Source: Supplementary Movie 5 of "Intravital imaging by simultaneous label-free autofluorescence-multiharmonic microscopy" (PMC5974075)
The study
The authors build a microscope that collects four label-free signals at once from one 1110 nm pulsed excitation, and test it on surgically exposed mammary tissue of living, anaesthetised rats with chemically (NMU) induced mammary tumours.

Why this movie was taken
To test whether single leukocytes outside the vessels can be followed without any stain, at a site 1 mm from a tumour. Green is second-harmonic signal (collagen fibres); magenta is third-harmonic signal (optical interfaces; strong in leukocytes and at adipocyte boundaries); yellow is FAD autofluorescence (also seen in red blood cells); cyan is NADH autofluorescence (also used as the signal for lipid). Channels are overlaid in one panel, so mixtures can look white or orange. One image was recorded every 2 s, smoothed over neighbouring frames; the clock (min:s) runs from 00:00 to 67:20. Numbered circles and coloured traces are added marks for manually tracked cells. No scale bar is shown; the typical field is about 0.4 mm wide.

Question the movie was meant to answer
How do individual leukocytes behave over about an hour, and does the surrounding tissue change?

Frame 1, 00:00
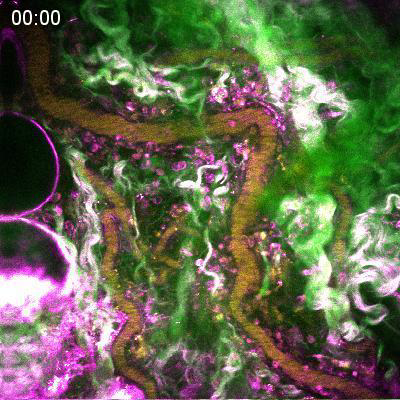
This is living mammary stroma about 1 mm from a carcinogen-induced tumour, where blood vessels, collagen, fat cells and immune cells share one space. Red blood cells fill the branching vessels with FAD autofluorescence. Their lumens look evenly filled rather than packed with separate cells, as expected if blood is flowing faster than the smoothed 2 s imaging can resolve, though one frame cannot prove flow. The main vessel is roughly 20–25 µm wide if the field is typical, which would fit a venule, the usual exit site for leukocytes in inflamed tissue.

Fibroblast-made collagen gives the second-harmonic signal, as wavy bundles and a diffuse mesh that support the tissue and can guide or obstruct migrating cells. Large adipocytes border it, their dark lipid interiors outlined by third-harmonic signal at the membrane; the saturated patch beside the lower one is harder to assign.

Many small, rounded cells, about 10 µm across with granular third-harmonic signal, already lie outside the vessels, crowded along the main vessel and at its bend. They are probably leukocytes that entered earlier, suggesting an inflamed stroma, from tumour, surgery or both. Their subtype and motility are still unknown; the recording will test whether they patrol, stay put or change the matrix.

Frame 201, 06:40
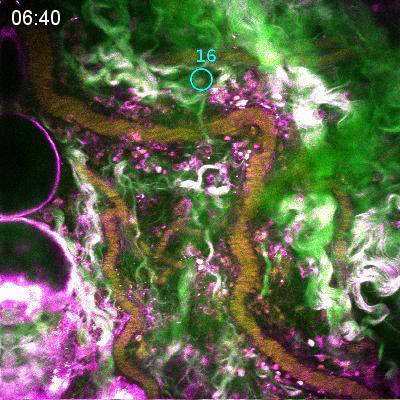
The leukocytes outside the vessels are already redistributing within minutes, while the vessels and main collagen bundles hold their positions. Below the main vessel, many of the rounded cells seen at the start have been replaced by a different arrangement, and in the narrow space between adipocytes and collagen two round cells give way to irregular, elongated profiles. This fits amoeboid crawling, in which actin-driven shape change lets leukocytes squeeze through gaps without digesting the matrix. With cells this crowded, I cannot link most of them individually.

Not every cell travels. Tracked cell 16, beside the collagen above the vessel, moves almost nowhere over more than five minutes; it may be adherent, resident or pausing. The cluster at the vessel bend also persists, perhaps held by local adhesion or chemoattractant.

The saturated patch by the lower adipocyte shrinks as nearby outlines and fibres shift subtly, so a small change in focal depth is likelier than lipid loss, and could also alter which leukocytes are visible.

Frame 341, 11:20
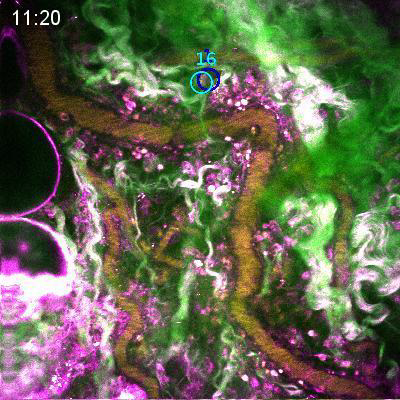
Two neighbouring leukocytes now show clearly different motility in the same patch of stroma. Cell 1, first marked at 09:36, travels along the collagen toward the crowded vessel bend and passes cell 16, covering roughly 34 µm in about 1.7 min if the field is typical. That is about 20 µm/min, with similar speed in both halves of the path. In other tissues, such speed belongs to amoeboid neutrophils or fast lymphocytes rather than slowly crawling macrophages, but the subtype remains unproven.

Cell 16 stays within a few micrometres while cell 1 goes by, so a physical block is unlikely to explain its stillness; differences in activation, adhesion or cell type are likelier. The direct path suggests chemoattraction or guidance by fibres, though one short track cannot separate them.

The saturated patch at the lower adipocyte has expanded again, as part of the adjacent small vessel fades. This supports shifting focal depth over lipid loss; vessels and collagen otherwise persist.

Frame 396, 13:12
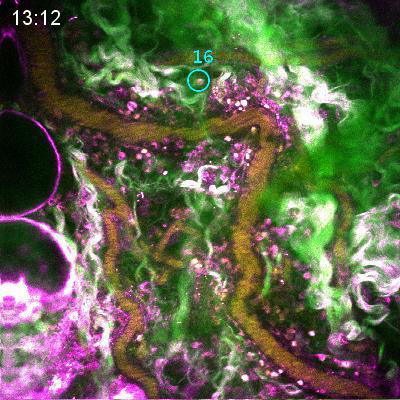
Cell 1 reaches the edge of the leukocyte cluster at the vessel bend, but slows on the way. It pauses briefly beside cell 16, then moves about 13 µm in roughly a minute if the field is typical, about half its earlier speed. The earlier 20 µm/min therefore describes a fast phase. Slowing near the cluster could reflect crowding, adhesion or a local attractant; its track ends there before 12:48, so whether it joins, leaves focus or is simply lost among its neighbours is unknown.

Cell 16 drifts only about 4 µm, still fitting an adherent or resident cell. A small, bright cell-sized body keeps its place at the vessel bend throughout. It may be a leukocyte held on the wall, since a free cell would be swept away, but it could also lie above or below the lumen.

The saturated patch by the adipocyte shrinks again while some fibres fade, so the tighter line of leukocytes along the outer bend may partly reflect focal drift.

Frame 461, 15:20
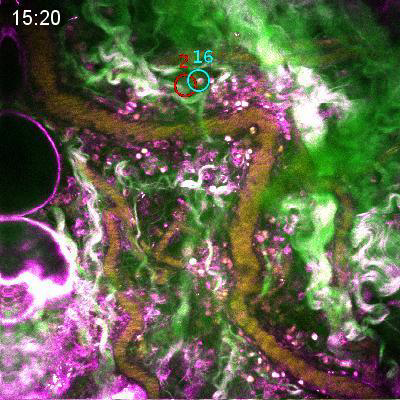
Cell 16 stays anchored while the leukocytes around it rearrange. It shows no measurable displacement over two more minutes, which strengthens the case for adhesion or residence over a brief pause. Cell 2 is newly marked about 15 µm away if the field is typical, lying roughly 13 µm to the vessel side of the line cell 1 took past this collagen. It has barely moved yet; if it joins the same route, a shared guidance path would become more likely than one cell's chance course.

Between the adipocyte and the wavy collagen, a drawn-out, granular third-harmonic profile appears by about 13:52 and is more compact from about 14:40. This is probably one or more leukocytes squeezing into the gap and rounding up, though focal drift could also reveal it.

The bright interface below that adipocyte spreads steadily, outlining a second rounded body, perhaps another fat cell cut at a changing depth. The cell-sized body at the vessel bend still holds its place, and the main vessel and large collagen bundles show no clear remodelling.

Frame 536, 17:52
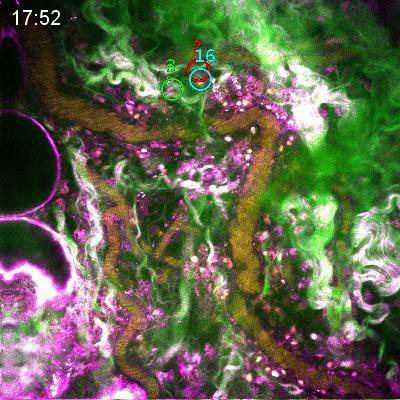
The main vessel temporarily loses part of its red-cell column. From about 16:10 the FAD signal ends bluntly at the lower curve of the main vessel and the segment beyond dims by roughly a third, while the part before it stays filled. Collagen and leukocytes beside this stretch keep their sharpness, so a local drop in red-cell content, perhaps from a leukocyte plug or stalled flow, is likelier than the whole tissue drifting through focus; local tilting of the vessel is still possible.

Outside, cell 2 moves in a stop-and-go pattern, as leukocytes often do when they alternate between adhesion and amoeboid crawling. It creeps about 5 µm until 16:08, advances roughly 15 µm in the next 48 s if the field is typical, then nearly stops beside cell 16, which drifts only 1–3 µm. Both cell 1 and cell 2 have now paused there, so a shared adhesive site or local signal is possible, though two cells could do this by chance. Cell 3, marked from 17:28, enters from farther back and has moved about 9 µm toward cell 2's starting area, hinting at a used corridor.

Leukocytes along the main vessel's inner side rearrange again, and the second body beneath the adipocyte enlarges, probably as the focal depth there shifts.

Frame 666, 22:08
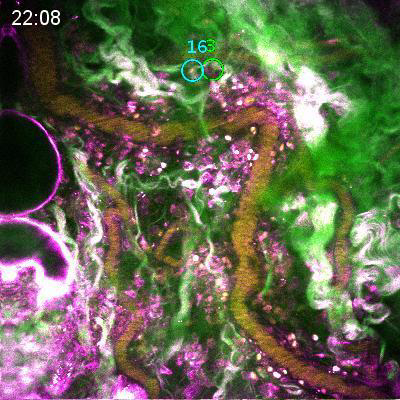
Leukocytes keep using the same corridor along the collagen toward the crowded vessel bend. Cell 2 leaves its pause beside cell 16 and reaches the cluster edge by 19:12, moving about 13 µm in the preceding 40 s if the field is typical; its track ends among its neighbours at 19:52. Cell 3 follows, covering roughly 28 µm in 80 s, then slows to about 5 µm/min beside cell 16. Three similar routes, each with a slow phase there, favour shared guidance or a local attractant over chance, although the tracked cells may be a selected sample.

Cell 16 is not permanently anchored: between 19:12 and 20:00 it shifts about 12 µm away from the cluster, while nearby collagen barely moves. It may have crawled or been displaced by cell 3; since they nearly overlapped, a tracking swap is possible.

The main vessel's red-cell column is continuous again by 19:12–19:20 and its far segment brightens back to its earlier level. The neighbouring collagen never lost its texture, so this looks like a brief local obstruction or flow change that cleared, although a local shift of the vessel in depth is not excluded.

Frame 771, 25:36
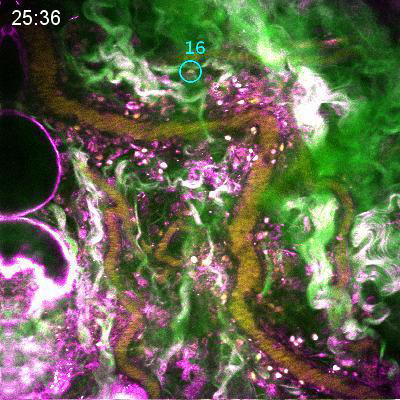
Cell 3 becomes the third tracked leukocyte to reach the near edge of the cluster at the vessel bend, again in uneven steps. After its slow phase beside cell 16, it turns toward the vessel and covers about 7 µm in 32 s if the field is typical, then only 3–4 µm in the next 40 s. Its track ends before 24:00, so joining the cluster is plausible but not shown. Repeated slowing here fits crowding, adhesion or a local retention signal.

Cell 16 wanders only a few micrometres, without clear net travel, at the site it took up by 20:00. It evidently switches between a short shift and long arrest, although the possible earlier tracking swap remains unresolved.

Below the main vessel, leukocytes regroup into a denser patch by the wavy collagen. The faded part of the small vessel near the adipocyte becomes more continuous by 23:20, further evidence against closure, while the main vessel and large collagen bundles persist without clear remodelling.

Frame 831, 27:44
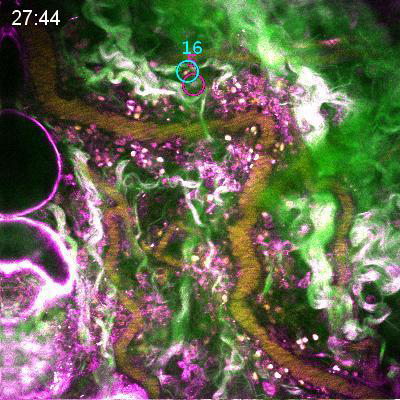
Leukocyte traffic along the collagen corridor continues around a cell that stays put. By 27:20 another cell is marked beside cell 16, its number hidden behind that cell's label. It moves about 12–13 µm toward the cluster at the vessel bend in 24 s if the field is typical. That is roughly 30 µm/min, a fast amoeboid burst, though too brief to set a typical speed. It is the fourth tracked cell on this stretch, strengthening the case for a shared route; whether it slows near the cluster is not yet shown. Cell 16 drifts only about 3 µm, so its long arrest continues despite the close passage.

At the bend itself the red-cell column thins, with a dark gap across it by 26:40, where compact bright bodies now line the vessel's margins. Adherent leukocytes narrowing the lumen, pressure from the cluster, or a local shift in depth could each cause this.

A compact, granular third-harmonic body appears beside the upper adipocyte by 26:40 and remains there. It is probably a leukocyte that arrived and paused, since the adipocyte's outline hardly changes, although entry from another depth is possible. Large collagen bundles show no clear remodelling.

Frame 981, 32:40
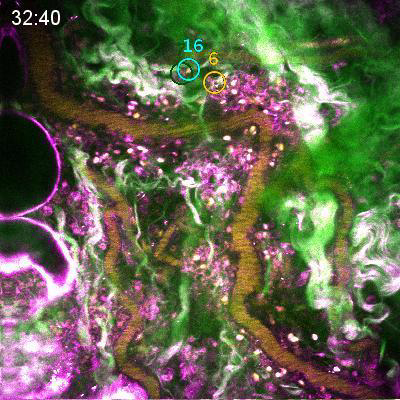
Leukocytes keep moving one after another along the collagen corridor, and they differ in how they slow near the cluster at the vessel bend. The cell marked at 27:20, apparently number 5, covers about 14–15 µm in each of two successive 48 s steps if the field is typical (about 18 µm/min). It reaches the cluster edge at 29:20 without clear slowing, and its track has ended by 30:08. Cell 6 starts beside cell 16, moves at about 20 µm/min, drops to roughly 5, then recovers to 10–12 as it enters the edge. The slow phase is thus common but not obligatory, which fits local crowding or transient adhesion better than a fixed stopping point. Cell 16 shifts only about 2 µm, and another cell is newly marked beside it.

The body beside the upper adipocyte is gone by about 29:20, so its pause was short or it left focus. In the nearby gap, granular cells gather into a rounder group and third-harmonic signal covers more of it, probably by crawling.

The matrix is beginning to change locally: the dense collagen beside the bend, where the outer cluster borders it, loses some of its brightest area, as does the collagen strand by the adipocytes, while collagen elsewhere holds steady. Fibres pushed aside, matrix loss or local tilting could explain this.

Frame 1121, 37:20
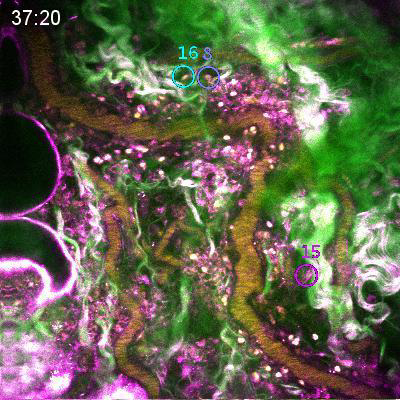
Leukocyte traffic continues along the collagen corridor, while a cell elsewhere shows that crawling is not confined to that route. If the field is typical, cell 6 moves another 12 µm into the cluster edge by 33:28. Cell 7, marked beside cell 16 at 32:40, averages 17–19 µm/min to 34:16, then nears the cluster at about 14. Cell 8 follows in steps of roughly 12, 4 and 11 µm per 48 s, slowest while overlapping cell 16. Cell 16 stays nearly fixed until 36:32, then shifts about 6 µm away from cell 8, perhaps a brief crawl or a nudge.

Cell 15, between the main vessel and a thick collagen bundle, creeps at about 5 µm/min, then turns and reaches about 22 µm/min toward the collagen, away from the vessel. This burst suggests local cues or intrinsic stop-and-go motility, rather than one attractant drawing every leukocyte to the bend.

The rounded group beside the adipocytes loses its outline because leukocytes now fill the gap more widely; third-harmonic signal covers about 58% of it, up from 46%. At the bend, the red-cell column is thin and broken by about 36:00, where leukocytes and compact bodies crowd both margins, so the lumen may be narrowed, although a local depth shift is possible.

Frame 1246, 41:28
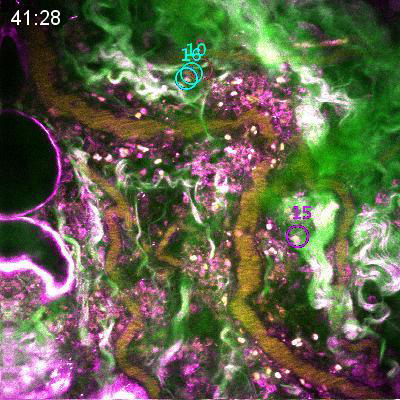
The main vessel now shows what look like leukocytes moving on its wall, a possible earlier stage than the tissue crawling followed so far. Cells 17 and 18 each make one fast jump and then slow. Cell 17 moves about 29 µm in 8 s just after it is marked at 37:44 if the field is typical, then continues at about 25 µm/min, drawn out along the vessel's inner margin. Cell 18 creeps about 11 µm in 64 s, covers about 49 µm within 8 s after 39:36, then slows to about 27 µm/min by 40:40. The jumps, 4–6 µm/s, are too fast for crawling and match slow rolling in LPS-inflamed venules (5–7 µm/s, PMC3919751); the slower phases fit intravascular crawling. Detachment and re-adhesion would link them, although cell 18's signal is faint at the end and its identity across the jump is uncertain. Both move away from the bend, and neither is seen to cross the wall.

Outside, cell 15 follows the thick collagen bundle's margin for about 40 µm at 5–15 µm/min, suggesting contact guidance. Cell 8 nears the cluster before its track ends; cell 10 passes over nearly stationary cell 16 at 8–10 µm/min, behind another newly marked cell, apparently number 9. The thick bundle itself shows no clear change.

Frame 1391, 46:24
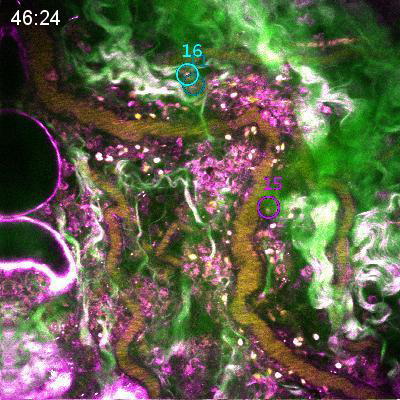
Cell 15 turns back, showing that a leukocyte here can visit the collagen and leave again. If the field is typical, it travels about 40 µm from the thick bundle to the outer margin of the main vessel, slowing from about 14 to 3 µm/min by 44:48. It then recovers to about 10–12 µm/min along the vessel, toward the bend. This reversal weakens the idea of lasting contact guidance by that bundle and fits exploratory stop-and-go crawling, or a response to shifting cues near the vessel.

Cell 10 leaves cell 16 at about 5 µm/min, speeds up to 9 and nears the cluster before its track ends. Another cell, apparently number 11, is marked near cell 16 at 44:56, barely moves until 45:52, then advances about 7 µm; cell 16 shifts only about 5 µm.

Inside the bend, leukocytes pack into a denser group around a small dark core, their signal now covering about 41% of that tissue against 33% five minutes before. At the same time the bright collagen beside the bend recedes where the outer cluster borders it, while collagen farther from leukocytes stays constant. Cells clearing or displacing fibres would give this pattern; local tilting remains possible. A bright pair nearby stays put, while the group beside the adipocytes thins out.

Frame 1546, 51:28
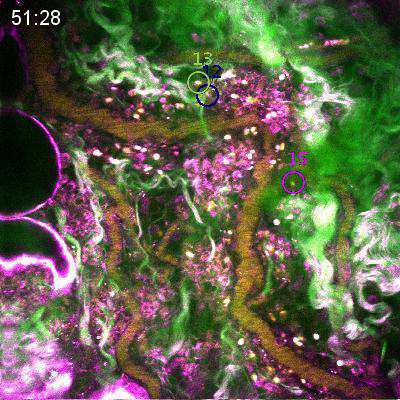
Leukocytes refill the gap between the adipocytes and the wavy collagen, so the thinning seen there earlier was reversible. Granular third-harmonic bodies increase over several minutes and pack the upper gap by 51:28. The neighbouring adipocyte edges and small vessel barely shift, which favours crawling in. The brightest part of the wavy collagen strand beside the gap shrinks meanwhile, so fibres may be pushed aside, degraded or moved slightly out of plane.

Cell 15 leaves the vessel margin again, this time for the collagen mesh beyond the thick bundle. If the field is typical, it moves at 8–12 µm/min, then 6–7 as it enters the mesh. This second turn fits exploratory crawling, perhaps slowed by denser matrix.

The corridor stays in use: cell 11 speeds up from about 6 to 10 µm/min near the cluster before its track ends, while cell 12 slows from about 15 to 5–8 and cell 13 follows at about 13. Cell 16's track ends by 47:12; cell 13 first appears near its last site, so they could be the same cell. The thick bundle and the collagen above the vessel hold steady.

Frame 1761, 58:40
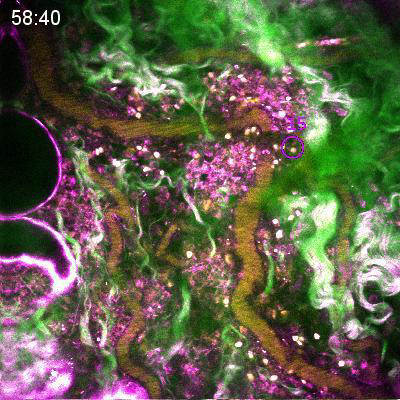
Leukocytes keep converging on the vessel bend, and cell 15 now approaches it from the collagen side. It crosses out of the mesh and runs almost straight for about 35 µm if the field is typical, slowing from about 10 to 4–5 and then 3 µm/min beside the cluster. This third change of course weakens purely random wandering: a local attractant could draw it, although the collagen edge and vessel might simply channel it.

Cell 13 covers about 13 µm at 11 µm/min, slows to 6 and loses its track at the cluster edge, last marked at 54:08. The cluster then extends over that part of the corridor, consistent with arriving cells staying.

Leukocytes now pack both sides of the bend, and inside it they surround the dark core, clear from 55:04 to 58:40. Neutrophils in other tissues swarm around damaged cells, but this core could equally be a small lumen or void. Between the two packs the red-cell column is only a thin trace. The bright collagen beside the outer pack covers about half the area it did before 30 min, while more distant bundles keep theirs. That contrast favours a local effect of the crowd or local tissue displacement over focal drift of the whole field.

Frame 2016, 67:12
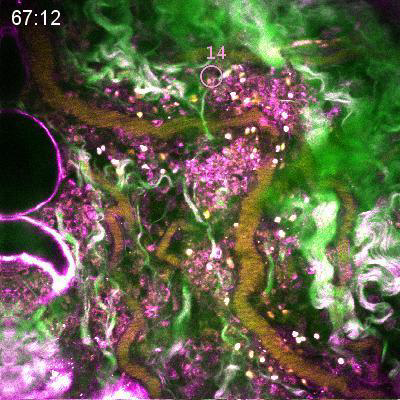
Cell 15 ends its wandering at the cluster. It stalls for over a minute, moving only about 3 µm if the field is typical, then turns along the outside of the bend and reaches the cluster edge at 5–7 µm/min by 62:56. Its track ends before 64:16, so whether it stays is not shown. Arrival from the collagen side, not the usual corridor, makes guidance by one fibre path insufficient; a local attractant or retention signal fits better, still unproven. Cell 14 approaches from the corridor side at about 11–13 µm/min, so traffic continues to the end.

Beside the upper adipocyte, leukocytes leave part of the gap while others remain packed lower down. By contrast, a FAD-bright body beside the collagen strand barely moves, perhaps a different cell type or metabolic state.

At the bend, the red-cell column is now interrupted: it tapers off before the bend and resumes bluntly beyond it, with compact bodies and leukocytes around the dark stretch. Blockage, compression or local displacement of the vessel could explain this. The collagen next to the outer pack recedes further, so the surviving scaffold is stable away from the leukocyte packs but not beside them.

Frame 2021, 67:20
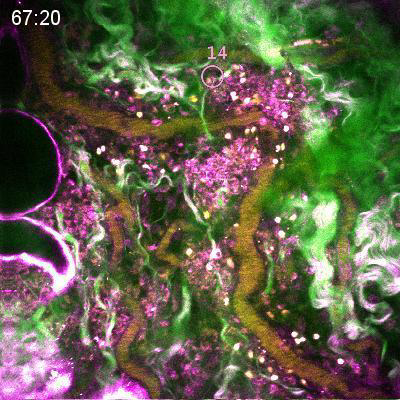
The system barely changes in these last eight seconds, as expected for cells crawling at around 10 µm/min, which would cover little more than 1 µm. Cell 14 shifts by about that much toward the cluster if the field is typical. This is compatible with its earlier pace but too close to marking error to count as a new phase, and the recording stops before showing whether it joins the cluster.

Leukocytes still pack the gap beside the adipocytes and both sides of the vessel bend. Small differences in granular texture and fibre visibility could be slight crawling, focal shift or noise.

The recording therefore ends with dense leukocyte packs, an interrupted red-cell column between the two at the bend and thinned collagen beside them, while the adipocyte borders and more distant bundles stay in place. Repeated arrivals at the bend favour a shared cue or path, but without labels or perturbation the movie cannot identify the leukocyte subtype, the attractant, or whether tumour, surgery or the imaging itself caused the inflammation.

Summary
In this stroma near a tumour, venule-sized vessels carry red cells, collagen and adipocytes form the scaffold, and leukocytes crawl through the spaces between. At 00:00 many leukocytes already lie outside the vessels. From 09:36, tracked cells pass one after another along a collagen-lined corridor to the vessel bend, alternating bursts of about 15–30 µm/min with slow phases near 5 (if the field is typical). Cell 16 stays within a small area until about 47:12. At 37:44–40:40, cells 17 and 18 move along the vessel wall, each with one jump at 4–6 µm/s, suggesting rolling between slower crawling phases; cell 18's link is uncertain. Cell 15 wanders between collagen and vessel, then reaches the cluster at about 62:56.

The larger event is swarm-like clustering. Leukocyte-type signal inside the bend grows from about 13% of the tissue at 00:00 to 46% at 67:12, outside it from about 34% to 50%, and beside the adipocytes from about 29% to 59%. Continued arrival fits a shared attractant, local retention or easy paths. No crossing of a vessel wall is seen.

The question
Largely answered for behaviour. Individual leukocytes can be followed without stain, and they differ: corridor cells travel to the bend (09:36–67:20), cell 16 mostly stays (15:20, 27:44, 46:24), and cell 15 reverses before joining the convergence (46:24–62:56). Crowded cells cannot be linked, tracks end at the cluster, and the tracked cells may be selected.

The tissue does change, locally. Adipocyte borders and collagen away from the packs persist from 00:00 to 67:20, but collagen beside and inside the bend, and beside the adipocytes, diminishes as leukocytes accumulate, mostly after about 28 min. The red-cell column also changes at the bend. Focal drift of the whole field does not explain losses confined to these places; local tilt or displacement could. Subtype and cause (tumour, surgery or imaging) remain unknown.

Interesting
First, bright collagen beside the bend falls from about 26% of its area at 00:00 to 10% at 67:12, while three reference collagen areas end near where they began. Curled fibres inside the bend, clear at 15:20, are largely lost by 46:24. Lower collagen density with leukocyte clustering is also reported after LPS with this type of microscopy (PMC7683517). I am fairly confident of a local change, less so of its mechanism: displacement, digestion or local tilt. Depth stacks, with protease inhibition or neutrophil depletion, would test this.

Second, compact bodies with strong combined signals roughly double by 30:24 and then level off, and several hold nearly the same sites to 67:20. They could be arrested, metabolically altered or dying leukocytes, or another cell type. I am fairly sure of the increase, not the cause. Fluorescence lifetime imaging, a death dye and subtype antibodies would help.

Third, the red-cell column is interrupted twice. At 16:10–19:10 it breaks at the lower curve and recovers, while neighbouring collagen stays in focus, as a brief plug or flow change would do. At the bend it is gapped by 26:40, varies, and is interrupted at 67:20 between the two leukocyte packs. Compression, adherent cells, reduced flow or local displacement could each explain this; confidence is moderate that the change is local, low for cause. A plasma tracer, fast line scans and depth stacks would distinguish them.

